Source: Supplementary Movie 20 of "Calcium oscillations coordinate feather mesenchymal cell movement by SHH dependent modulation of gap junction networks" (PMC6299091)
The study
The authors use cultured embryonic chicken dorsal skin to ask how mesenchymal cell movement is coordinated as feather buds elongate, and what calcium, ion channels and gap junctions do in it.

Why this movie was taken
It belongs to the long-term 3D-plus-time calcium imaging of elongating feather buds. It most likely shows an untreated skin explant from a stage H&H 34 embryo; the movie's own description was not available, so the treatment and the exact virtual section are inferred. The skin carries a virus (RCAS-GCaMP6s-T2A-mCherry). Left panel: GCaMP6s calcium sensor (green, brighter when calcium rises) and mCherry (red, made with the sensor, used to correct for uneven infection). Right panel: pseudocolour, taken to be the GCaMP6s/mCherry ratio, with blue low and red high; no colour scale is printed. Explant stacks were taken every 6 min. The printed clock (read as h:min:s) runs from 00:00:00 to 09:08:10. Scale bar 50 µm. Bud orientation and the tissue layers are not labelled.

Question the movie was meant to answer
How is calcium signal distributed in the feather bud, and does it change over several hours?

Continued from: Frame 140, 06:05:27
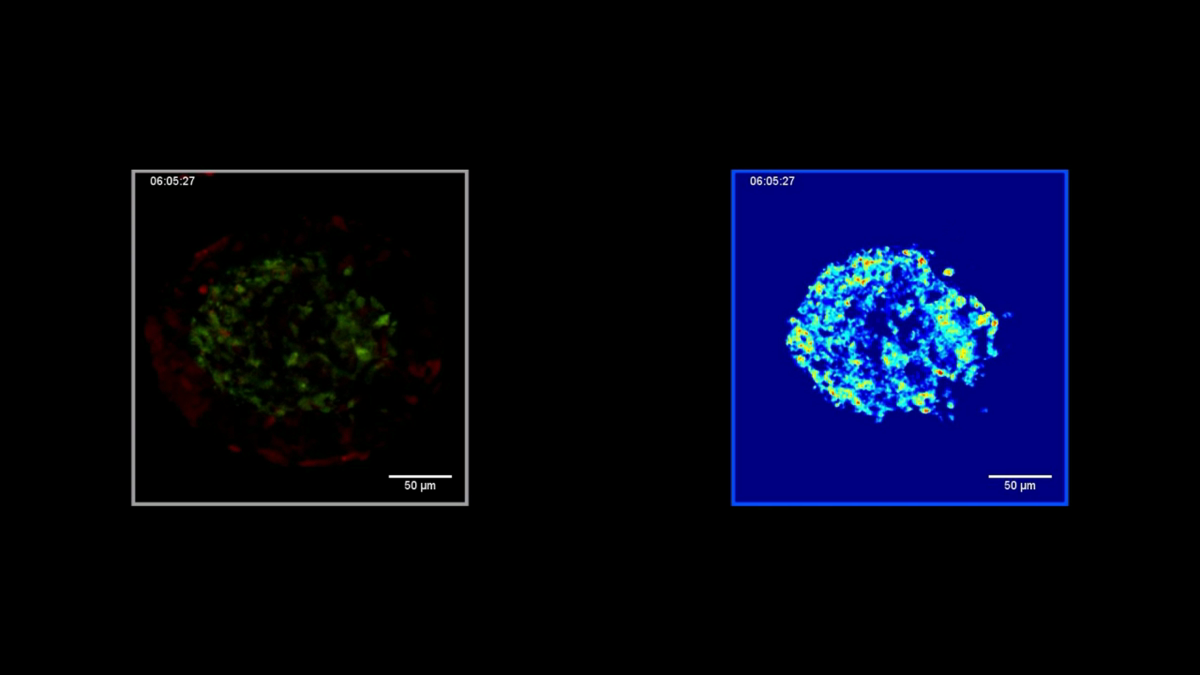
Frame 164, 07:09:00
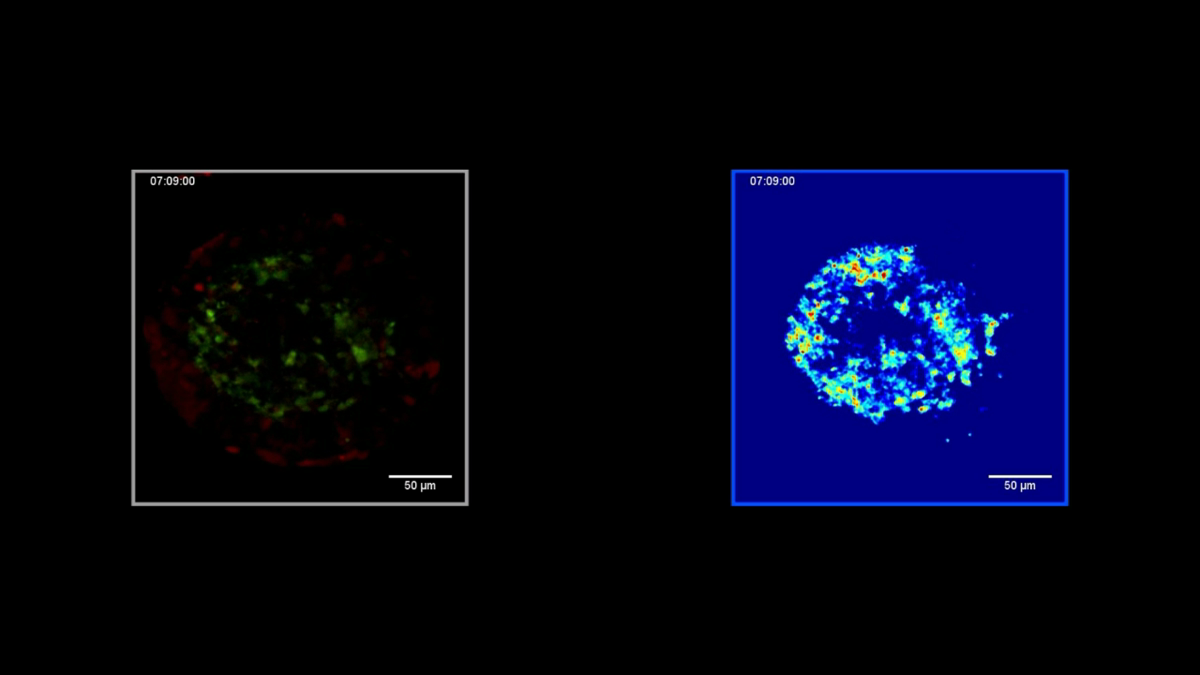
The bud's active sheet is starting to break into separate high-calcium clusters, and some of its brightest cells drop out altogether. The active area in the section shrinks by about a fifth while its outline holds near 160 by 130 µm, and the dark core widens from 06:37. Both GCaMP6s and mCherry continue to fall in the core, and the rare cells there with clear mCherry stay high, so the darkening reports lost label rather than cells pumping calcium out. A side-on section of the same bud (Supplementary Movie 21) still shows an active cap at 06:45, but gaps appear in it by 07:09.

The hottest cell, at the outer edge of the flank active first, peaks at 07:01. By 07:09 it has lost about three quarters of its GCaMP6s and two thirds of its mCherry. A cluster farther round that edge flares from 06:37 to 06:45, then both of its markers fade by 07:01. Cells that burst, die or leave the section would do this; calcium clearance alone would spare mCherry. The outlying cell beyond the shoulder differs: by 06:21 its GCaMP6s is gone while mCherry there largely persists, a true calcium fall.

Shoulder cells keep their GCaMP6s as they reach high ratios, so general bleaching is unlikely. Outer mCherry-positive cells stay silent.

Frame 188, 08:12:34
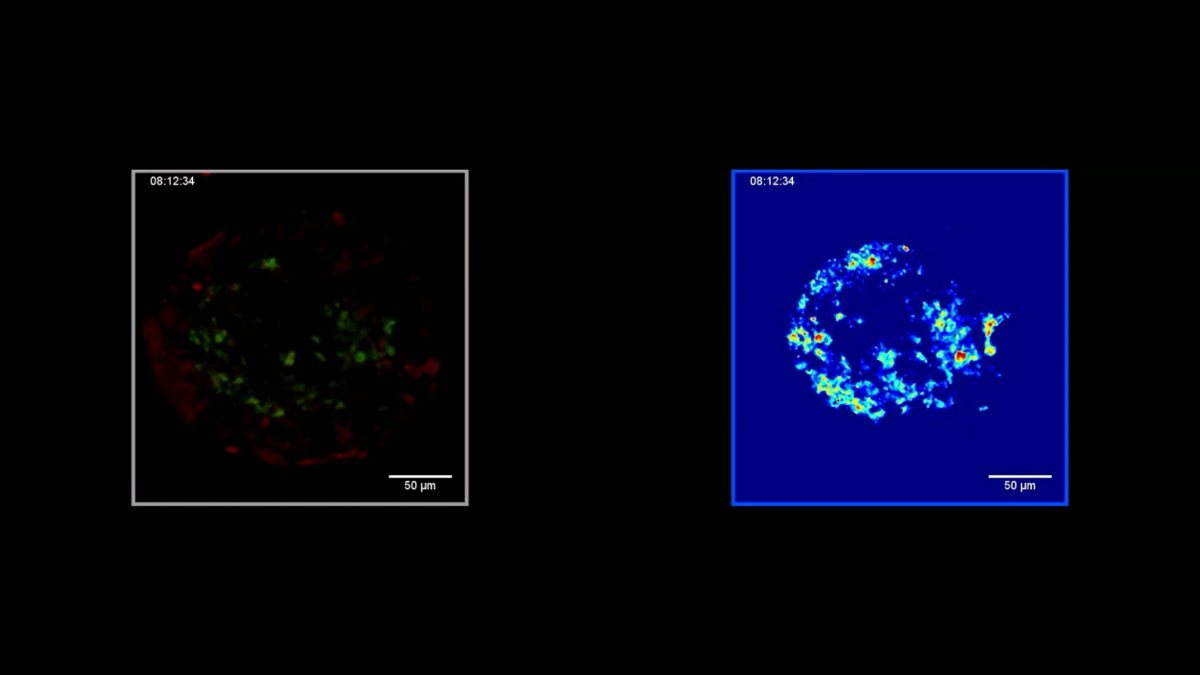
The bud's active sheet is thinning region by region, and the ring opens on one side. It changes little to about 07:25. By 07:48 the core has widened toward the shoulder, and by 08:12 the dark area reaches the rim between the shoulder and the flank active first. The shoulder cells shrink to a small cluster, while the arc farthest from the former patch and parts of both flanks persist. A side-on section of the same bud (Supplementary Movie 21) also shows the cap breaking into clumps, so this is not only a matter of where the plane cuts.

Much of the loss is of cells from view. An interior cluster loses both GCaMP6s and mCherry between 07:32 and 07:48. A pair on the opposite flank is brightest in GCaMP6s at 07:24; its ratio peak at 07:40 comes as both markers fade. A group on the flank active first brightens truly to 07:40, but its higher ratios at 07:48 and 08:12 come as GCaMP6s falls and mCherry falls faster. Death, displacement or a deeper position could each remove cells.

An outlying cluster beyond that flank gains GCaMP6s in place with steady mCherry, a real rise that argues against general bleaching. mCherry landmarks hardly shift in the plane, so lateral coordinated movement is still not evident.

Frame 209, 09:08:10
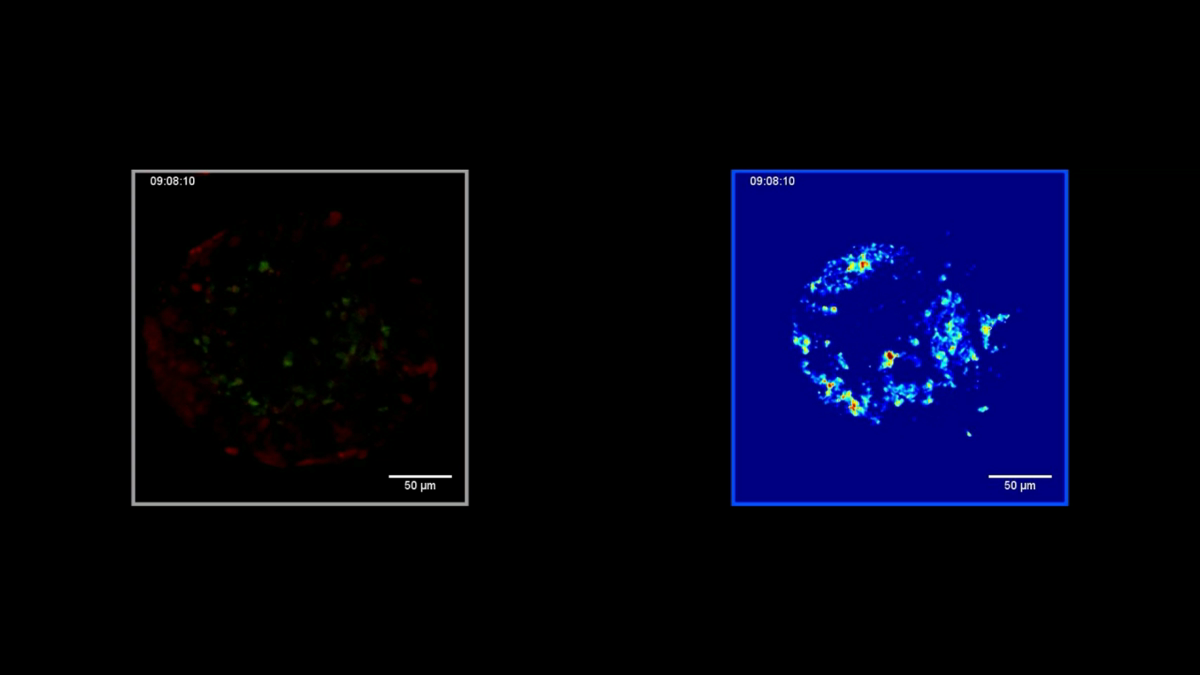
The bud's shared high-calcium state keeps winding down into separate islands, without the fast collapse that ended the first episode. The hottest cell on the flank beside the outlying cluster dims sharply by 08:20, and its neighbours settle to a low, even level. On the opposite flank a different pair from the earlier one reaches a high ratio at 08:36, then drops by 08:44, opening a second gap in the ring. Its GCaMP6s was already falling, so that peak reflects faster mCherry loss. The shoulder and the arc farthest from the former patch thin, and the outlying cluster loses GCaMP6s from 08:20 although its ratio stays high to 09:00.

One interior cell group truly brightens in GCaMP6s to about 08:36. Both its markers then fall by more than half to 09:08, so its final ratio peak does not show a further calcium rise.

Cells that still carry mCherry are increasingly quiet, so calcium falls in some, while loss of labelled cells or of light from the core removes others. Outer mCherry holds steady, which makes uniform bleaching unlikely.

Over nine hours calcium was regional and changed strongly: one brief shared rise, then a longer one decaying into islands. Landmarks stayed nearly fixed in this plane, so it links neither episode to lateral movement.

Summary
In a feather bud, cells set cytosolic calcium by balancing entry and store release against pumping, and gap junctions could let neighbours share changes. Here an inner sheet of cells, probably mesenchyme beneath the epithelium, switched between quiet and high-calcium states while most mCherry-positive cells around it stayed low. At 00:00 only a marginal cell pair was active. The sheet rose together by 00:47, held a plateau until about 01:35, then fell to a minimum near 02:23. A second rise began around 02:31, broadened toward the flank opposite the one that led the first by 03:42, and was sustained from about 04:30. From about 05:18 the centre of the section darkened in both labels, leaving a ring by 06:05 to 07:09, which broke into islands by 09:08. Single cells flared and dimmed on a shared level. Sustained entry or unresolved spiking could explain this; coupling is plausible but untested here. Connexin 43, the most abundant feather connexin, has been reported to help calcium signals spread (PMC11161087). Landmarks moved little in the plane, but a side-on section of the same bud shows the tissue rising about 25 µm in the first four hours, by growth or lifting.

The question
The movie answers this partly. Calcium signal is regional: it fills an inner domain about 105 to 160 µm across, inside a bud about 210 µm wide, with low-ratio infected cells outside (00:47, 03:42, 06:05). It also changes strongly over hours, from almost silent (00:00) through two group-wide rises to islands (09:08). Both rises and the first fall are real calcium changes: GCaMP6s follows them while mCherry changes much less, and the side-on section (Supplementary Movie 21) shows them too. The late decline is less certain, because both labels fade in the core and falling mCherry inflates some late ratios. Stacks 8 min apart cannot resolve spikes or fast waves, and the ratio is uncalibrated. Bud axis and treatment are unlabelled, so the movie cannot link calcium to elongation or cell movement.

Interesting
First, the two rises differ: the first collapsed within about 90 minutes with labelled cells still present, the second lasted several hours and led from the other flank. The bud may mature toward sustained activity, or may be recovering from mounting. I am confident of the difference, not its cause. Replicate explants with delayed imaging starts, plus faster sampling, would test this.

Second, the late ring is probably not a calcium shutdown from the centre outward. The plane cuts an arched active sheet below its crest, and a second, almost calcium-silent bud also loses its core mCherry (Supplementary Movie 23). Confidence is fairly high that label is lost; whether cells die, move or are hidden by tissue is open. Full-depth two-photon stacks with a constitutive nuclear label and an ATP challenge at the end would separate these.

Third, some bright cells lose both labels within one or two stacks: the rounded marginal patch at 02:15, the hottest flank cell at 07:09 and an interior cluster by 07:48. They could be dying cells overloaded with calcium or cells leaving the plane; confidence is low. In injured brain slices, calcium-loaded tissue goes with dead cells (PMC11232372). A death dye with a membrane label would identify their fate.

